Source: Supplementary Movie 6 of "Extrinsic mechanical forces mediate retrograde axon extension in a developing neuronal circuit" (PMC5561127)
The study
The authors film the developing olfactory placodes, paired groups of neurons lying on either side of the anterior brain, in living zebrafish embryos, and test what drives the cell movements that shape them and how their first axons form.

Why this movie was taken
It is part of the drug tests of the contractile machinery. Three ngn1:gfp embryos are shown side by side, as labelled: untreated (left), blebbistatin, which blocks myosin II activity (middle), and Rockout, which blocks its upstream activator Rock (right). Per the methods, each drug is used at 50 µM from the 12-somite stage. GFP (greyscale) labels early-born placode neurons and also some cells in the adjacent brain. Views are of the head from the dorsal side, by confocal or multiphoton microscopy at about 22 °C, with 10 min between frames; the printed clock runs from 0 to 690 min, starting around the 12-somite stage. The dashed line on the first frame probably marks the brain surface, and the red outlines on the last frame probably mark the placodes. The length of the scale bar is not stated.

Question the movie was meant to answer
Does inhibiting myosin II or Rock affect how the olfactory placodes take shape and how cells move, compared with an untreated embryo?

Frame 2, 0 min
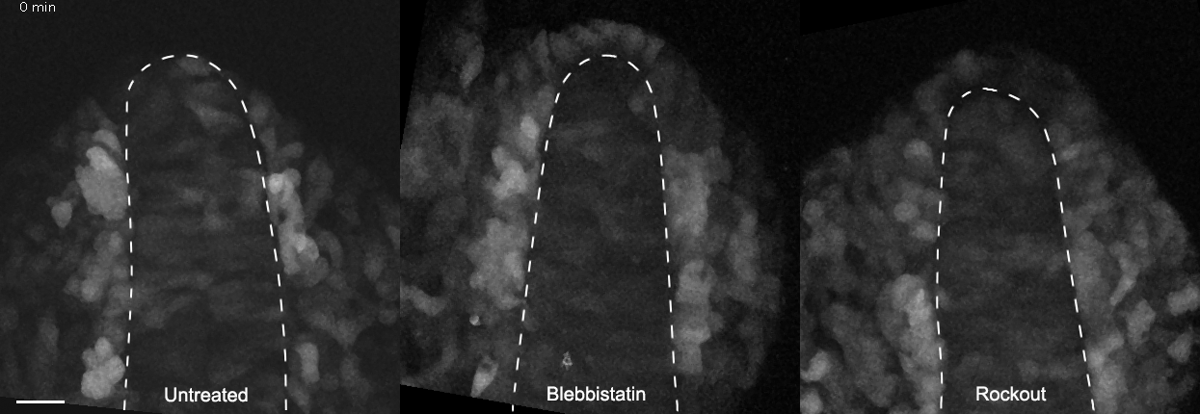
The early olfactory neurons are just switching on as two loose strips of cells flanking the forebrain, the starting state from which each placode has to gather. The ngn1:gfp reporter marks cells that have turned on this neurogenic gene. In all three embryos they lie along the brain's flanks as rounded cells and small clumps, separated by dimmer neighbours, with no compact cluster and no axon bundle discernible. Inside the brain, faint cells stretch across the midline axis, as expected of neuroepithelium.

In zebrafish, placode precursors are known to converge along the head-to-tail axis into a compact cluster on each side, from which axons enter the brain. Cells could do this by crawling, using actomyosin contraction to pull and retract, or could be partly carried by neighbouring tissues. Rock activates myosin II by promoting phosphorylation of its light chain, so Rockout and blebbistatin hit the same machinery at two levels; a shared defect would be stronger evidence than either alone.

The embryos do not start identically: the Rockout embryo has only scattered, weakly GFP-positive cells anteriorly and a brighter group further back, while the blebbistatin strips look more continuous. This probably reflects reporter onset, stage or mounting, so later comparisons should be made against each embryo's own start.

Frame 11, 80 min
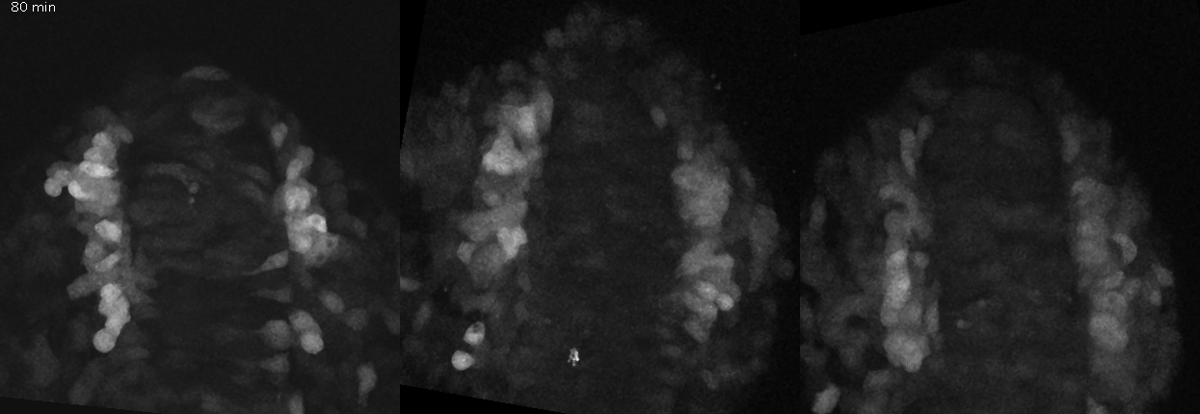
The untreated placode neurons have begun to gather along the head-to-tail axis, mainly because their rear cells advance. On one flank the hindmost clump moves toward a front group that barely shifts; on the other, front cells already move back toward the middle as well. The distance between the frontmost and rearmost bright cells falls by about a fifth on average. The cells between the clumps also brighten, so new reporter expression helps fill the gaps, but the steady displacement of recognisable clumps shows real movement.

Early gathering is not abolished by either drug: the same distance shortens by roughly 13–21% with blebbistatin and 16% with Rockout, not clearly less than in the untreated embryo. In the Rockout embryo, however, the whole strip moves forward, front cells included, and dim cells at the head's outer margin move with it while the brain tip does not. Part of this shift may therefore be carried by surrounding tissue.

In the untreated brain, wedge-shaped cells near the surface switch on GFP and taper toward the midline, probably new neurons keeping an inward process. Behind one blebbistatin strip, a cell rounds up and a pair replaces it 10 min later; if this is division, myosin II inhibition may be incomplete, but a neighbour entering view is possible.

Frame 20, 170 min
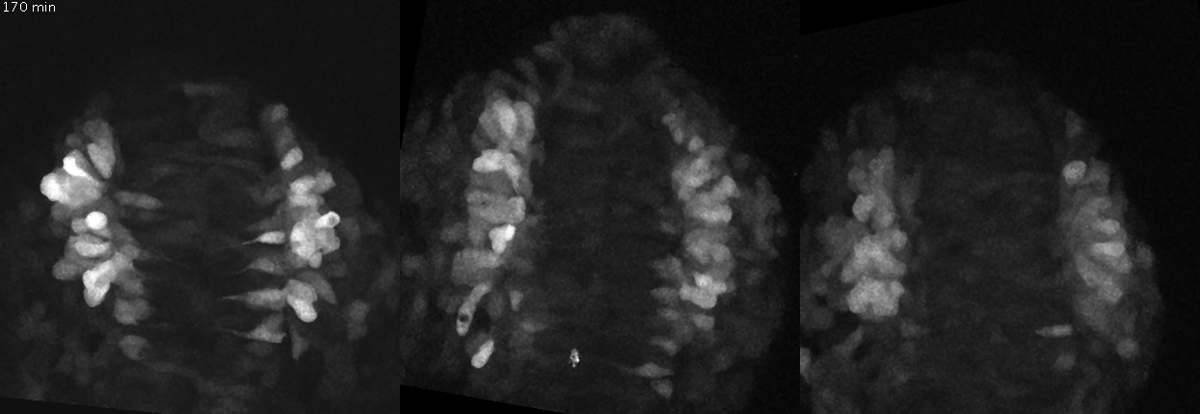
The untreated placode neurons now gather from both ends: rear cells keep advancing while front cells shift slowly back and outward. The distance between frontmost and rearmost cells is about 40% shorter than at the start. On one flank the rear clump's trailing tail drew in by about 140 min, as a crawling or carried cell mass could do, and the strip reads as two adjoining lobes. Many rounded cells are now elongated and fanned, with narrow ends toward the brain, perhaps an early sign of polarisation; no axon bundle is visible.

The drugs differ from each other. Both Rockout strips draw their rear forward and shorten by a third or more, but their front cells move forward too, the reverse of the untreated fronts. The blebbistatin strips nearly stall: they are only about a fifth shorter than at the start, and two cells trail behind one of them. With one embryo each, this may reflect dose or staging. The two placodes also move apart across the head in all three embryos, so this early outward shift does not distinguish the treatments.

More wedge-shaped brain cells with inward-tapering processes light up in the untreated embryo, and those already labelled shift forward, as forebrain neurog1:GFP cells are known to do (PMC11666240). Several appear with blebbistatin and one with Rockout, so neurogenesis continues despite treatment.

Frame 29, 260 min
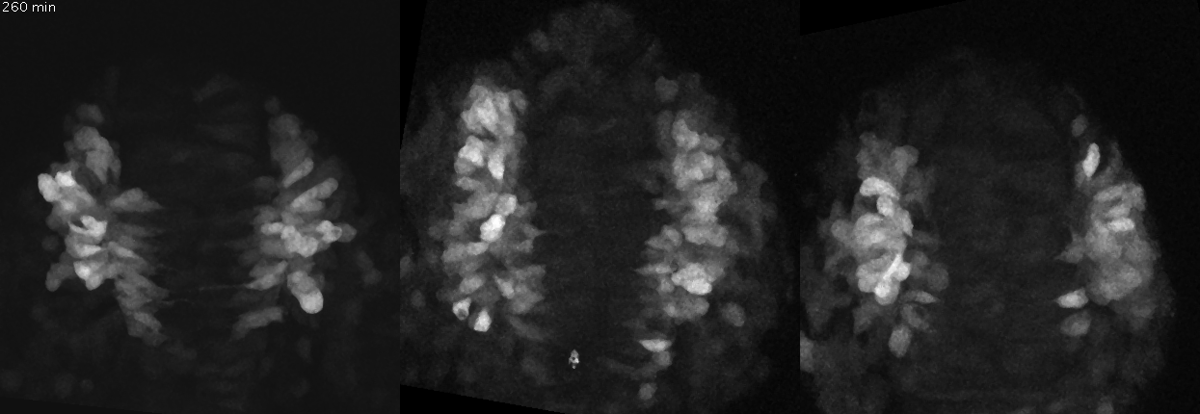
The untreated placode neurons move from travelling to packing. Rear cells that advanced earlier now slow sharply, while elongated cells fill the cleft between the two lobes and bring them closer to a single cluster about half as long as the starting strip. No axon bundle is visible yet.

The blebbistatin strips remain long and broad, barely shorter than at 170 min. Two trailing cells slowly close on the rear of one strip, so myosin II inhibition has slowed gathering without stopping all movement. The Rockout placodes each form a dense bright core as rear cells keep coming forward, and one continues to shorten. In the other the front cells move forward as fast as the rear, a bright front cell elongates and stays separate, and dimmer cells lie ahead of it, so the compact core does not represent the whole placode. The two drugs still do not match.

In the untreated brain, one wedge-shaped cell loses its long inward process by about 230 min and shortens, as a new neuron detaching from the midline surface could do. Further back, thin processes extend from both sides and nearly meet at the midline. These could be early commissural axons or remaining neuroepithelial processes. Brain cells also keep lighting up with both drugs.

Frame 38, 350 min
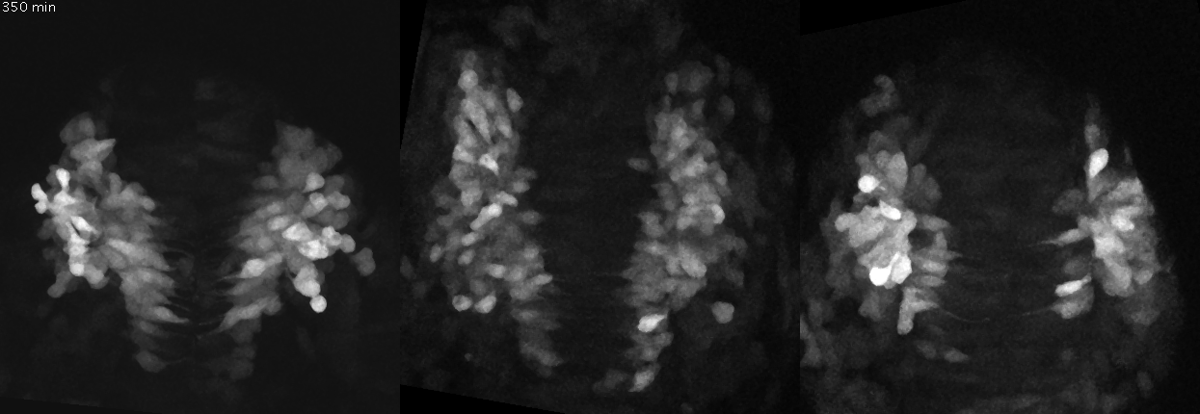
Placode gathering has largely slowed in the untreated embryo, whose clusters are now less than half their starting length and drift outward from the midline, while the brain neurons beside them change most. Wedge-shaped cells crowd the brain's flanks, and their fine, partly curved processes multiply near the midline by 350 min. That growth favours early commissural axons over leftover neuroepithelial processes, although a continuous crossing is not resolved. At the placodes' outer edge, some elongated cells become small and rounded; one at the rear resolves into two rounded bodies by about 340 min, through either division or fragmentation.

The blebbistatin placodes still form long strips, about 70% of their starting length, and their rear stragglers make little further progress, so a convergence defect looks more likely than a simple delay. Extra cells appear abruptly around it at 320 min, but the imaging changes at that frame, so they need not be new neurons.

The Rockout placodes keep a dense core, yet dim front cells now straggle ahead of both cores instead of drawing back. Their brain processes are dynamic: one inward process with a bright tip shortens between about 280 and 350 min, while a fine curved one appears on the opposite flank from about 330 min. This suggests that Rock inhibition has not frozen process remodelling. One cluster cell rounds up near the end, perhaps to divide or die.

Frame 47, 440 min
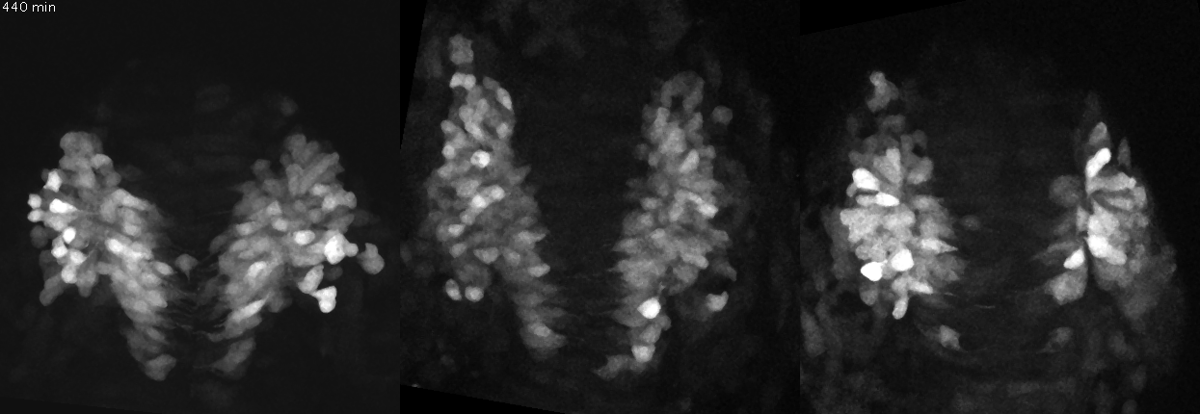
Placode neurons now mainly reorganise and move outward rather than gathering along the head-to-tail axis. In the untreated embryo the two clusters spread further apart across the head, while elongated cells fan out from their inner side, probably becoming polarised toward the brain; no axon bundle is clear. In zebrafish, this phase is known to carry cell bodies away from the brain while axon tips stay attached to it (PMC11666240). The adjoining brain columns fill in and angle toward the midline as more neurons light up.

The Rockout placodes show no matching outward spread, although their cores look similarly arranged. In one, elongated cells converge on a point facing the brain, and the formerly separate bright front cell has joined this fan, so Rock activity seems dispensable for it, if inhibition is effective. Dimmer cells still sit ahead of both cores. In the brain beside one, a wedge-shaped neuron loses its inward process at about 410 min, as in the untreated embryo earlier, and a dim neighbour rounds into a single large body by 430–440 min, perhaps preparing to divide. The fine curved process from the other flank still ends near the midline and barely lengthens, so it may be a stalled axon or a retained neuroepithelial process.

The blebbistatin strips remain long, with cells straggling at both ends, supporting defective convergence.

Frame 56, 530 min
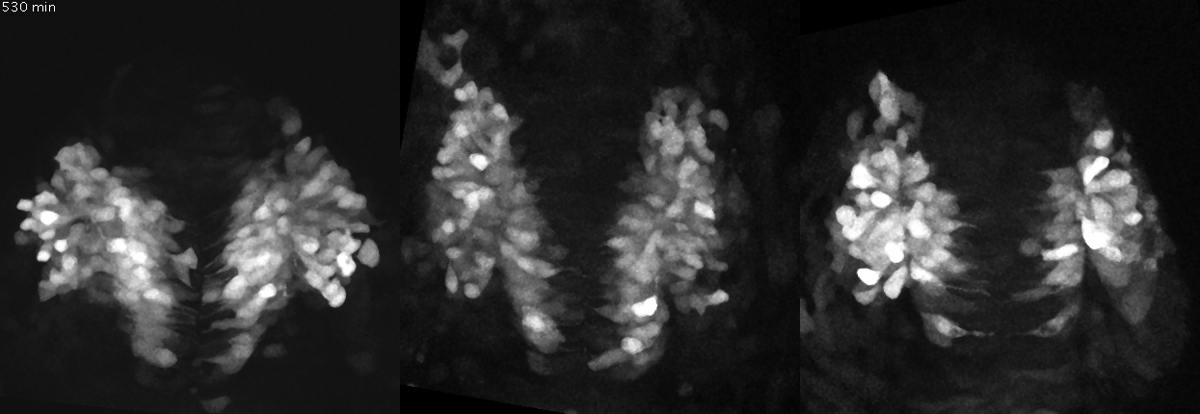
The untreated placodes keep moving outward from the brain as clusters, and the brain neurons between them keep thickening their columns. The distance between the placodes' outer edges grows again in this interval, while both treated embryos stay about as wide as before. Loss of outward spread is thus a second placode defect shared by the two drugs, beside poor convergence. The rounded cells behind one untreated placode draw in against it, making its outer edge more compact.

The blebbistatin strips remain long, with front stragglers spreading into a loose chain, and Rockout front cells likewise stretch into an elongated tip ahead of one core, so in both drugs the front end fails to draw back. Nearby brain cells still extend inward processes.

In the Rockout brain, more cells light up and taper toward the midline; one bright cell stretches into a spindle by about 500 min, then shortens again. Further back, a cell on each side sends out a thin process, and by 530 min these form a nearly continuous bridge across the midline. This is probably an early commissural axon pathway, though processes meeting at the midline could look the same. The fine process from the cluster's side still ends near the midline. No distinct axon bundle leaving a placode is resolved in any embryo.

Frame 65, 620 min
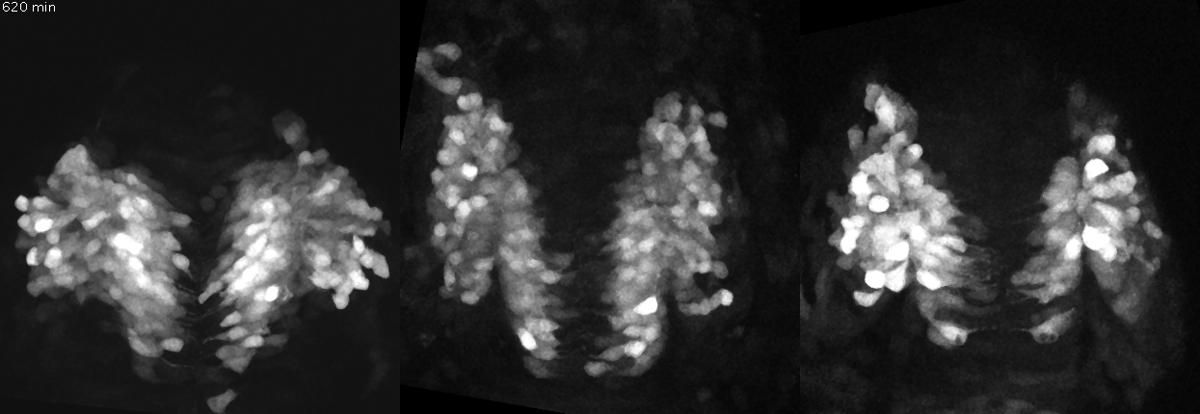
The untreated placode neurons now line up as a radial fan while the cluster continues to move away from the brain: long cells on one side point their narrow ends at a small region of the brain border as the two placodes spread further apart. Cell bodies moving outward with their tips held at the brain is how olfactory axons are known to form here, by retrograde extension (PMC11666240). The fan fits that, although single axons and an axon bundle are not resolved. Beside a bright brain cell behind that spot, a small branched structure appears by 560 min and keeps changing shape, perhaps a growth cone or the debris of a dying cell. The brain columns continue to fill in, and one cell pushes a blunt extension toward the midline.

The blebbistatin placodes stay long and spread outward little. At the rear of one, cells string outward instead of drawing in, so the convergence defect has not been made up late.

The Rockout placodes do not move apart either, and front cells still form a tapering tip ahead of each dense core, so they too remain elongated. Brain neurons thicken beside them and more fine processes appear near the midline. The thin rear bridge persists, and the cell bodies at its ends are rounder, leaving its identity as a commissural axon pathway unsettled.

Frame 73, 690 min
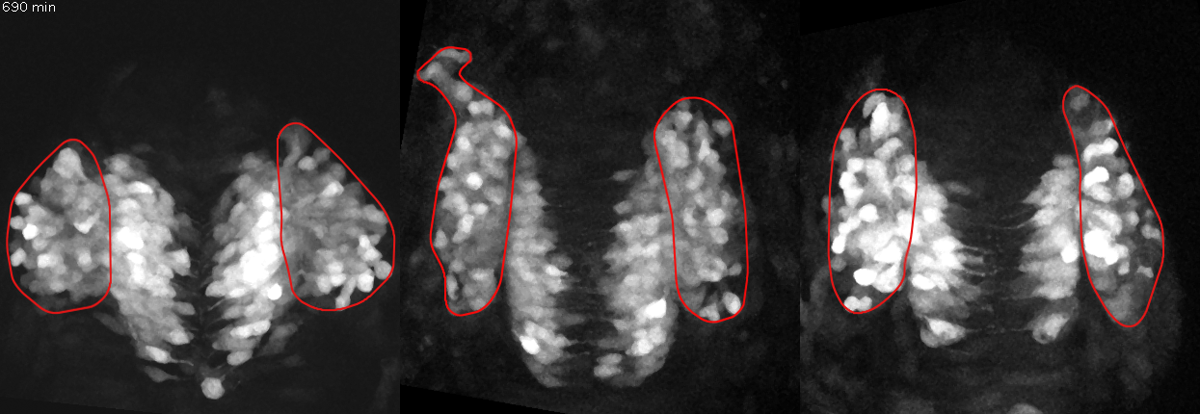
The untreated placodes end as short, rounded clusters set well out from the midline, while both drugs leave the placodes stretched head to tail. In the final outlines, the untreated placodes are about 1.6 to 1.7 times as long as wide, the treated ones roughly two and a half times or more. The Rockout outlines include the front stragglers and exclude the adjoining brain neurons, so the two drugs agree in final shape. Convergence therefore probably needs Rock–myosin II contractility, although one embryo per condition, unequal starting patterns and whole-embryo treatment leave open which tissue needs it.

The untreated placodes still edge apart in this last interval, while little gathering occurs. Ahead of one of them, a dim, separate front cell becomes linked to the cluster by a slender extension from about 650–680 min, so late joining at the front continues. The string of cells behind one blebbistatin placode comes apart by 650 min, its bright end cell rounding up without fully rejoining. A cell at the rear of one Rockout placode becomes two-lobed, perhaps dividing. Brain processes remain in both treated embryos. Behind the untreated brain columns, an angular cell rounds up at the midline where thin processes meet. No placode axon bundle is resolved.

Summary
Early olfactory neurons gather from loose strips beside the forebrain into one cluster on each side and then move outward from the brain, while neighbouring brain neurons differentiate and extend processes. In the untreated embryo, separate ngn1:gfp-positive clumps line the brain at 0 min. Rear cells advance quickly until about 170–260 min, while front cells move slowly back throughout, so the front-to-rear spacing of early bright cells halves by 260 min and falls by about 63% by 690 min. From about 350 min the main movement is outward: the distance between the placodes' outer edges grows by about a quarter, and by 620 min many cells in one placode point their narrow ends at the brain border. This fits the known retrograde axon extension, in which cell bodies move away while axon tips stay attached to the brain (PMC11666240). Wedge-shaped brain neurons appear by 80–170 min and build thick columns by 690 min, with fine processes near the midline from about 260–350 min.

With blebbistatin or Rockout, rear cells still move forward early and brain neurons still light up, but front cells do not draw back, late outward spread is nearly absent, and the placodes end long and narrow. Actomyosin contraction probably helps cells crawl, or neighbouring tissues move them; GFP alone cannot distinguish these. No placode axon bundle is resolved.

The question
Yes for this trio of embryos, with limits. Both inhibitors are associated with defective shape: at 690 min the outlined untreated placodes are 1.6–1.7 times as long as wide, the treated ones roughly two and a half times or more. Shortening is similar in all three up to 80 min, then the blebbistatin strips stall; they end about 38% shorter than they began. The Rockout placodes shorten well until about 170–260 min and then stop, ending about 27–48% shorter, with front stragglers hidden beside a bright core. Agreement between drugs acting at two levels supports a need for Rock–myosin II. Movement is reduced or misdirected rather than abolished. These values follow patches of bright cells in projections, not every cell. One embryo per condition, unequal starts and whole-embryo exposure leave effect size and responsible tissue open.

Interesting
First, the front ends are more affected than the rear. Rear cells draw forward under both drugs, yet front cells stay put or move forward instead of back, then straggle at 350–690 min. A second untreated embryo from the same study (Supplementary Movie 2) also draws its front back. Front and rear cells may depend differently on contractility. Confidence is moderate: with Rockout, dim cells at the head's margin also sweep forward while the brain tip does not, so rear cells may be partly carried. Nuclear tracking and mosaic myosin inhibition in placode cells would test this.

Second, outward movement fails late rather than early. All three pairs of placodes move apart until about 170 min, but from 350 min the outer width grows by about 25% untreated, 4% with blebbistatin and not at all with Rockout. Contractility may be needed in the tissue that moves the placodes, or poor convergence may prevent it. Confidence is moderate; sparse axon labelling and tissue-restricted inhibition would show whether axons fail to extend as well.

Third, brain development continues but may be altered. The GFP-poor midline gap ends clearly wider with Rockout and only slightly wider with blebbistatin, while a thin bridge nearly spans the Rockout midline at 530 min and some placode cells fan toward the brain by 440 min. Polarisation and outgrowth may need less Rock than convergence does. Confidence is low, since imaging depth and incomplete inhibition could contribute; axon and polarity markers, neuron counts and phospho-myosin staining would help.

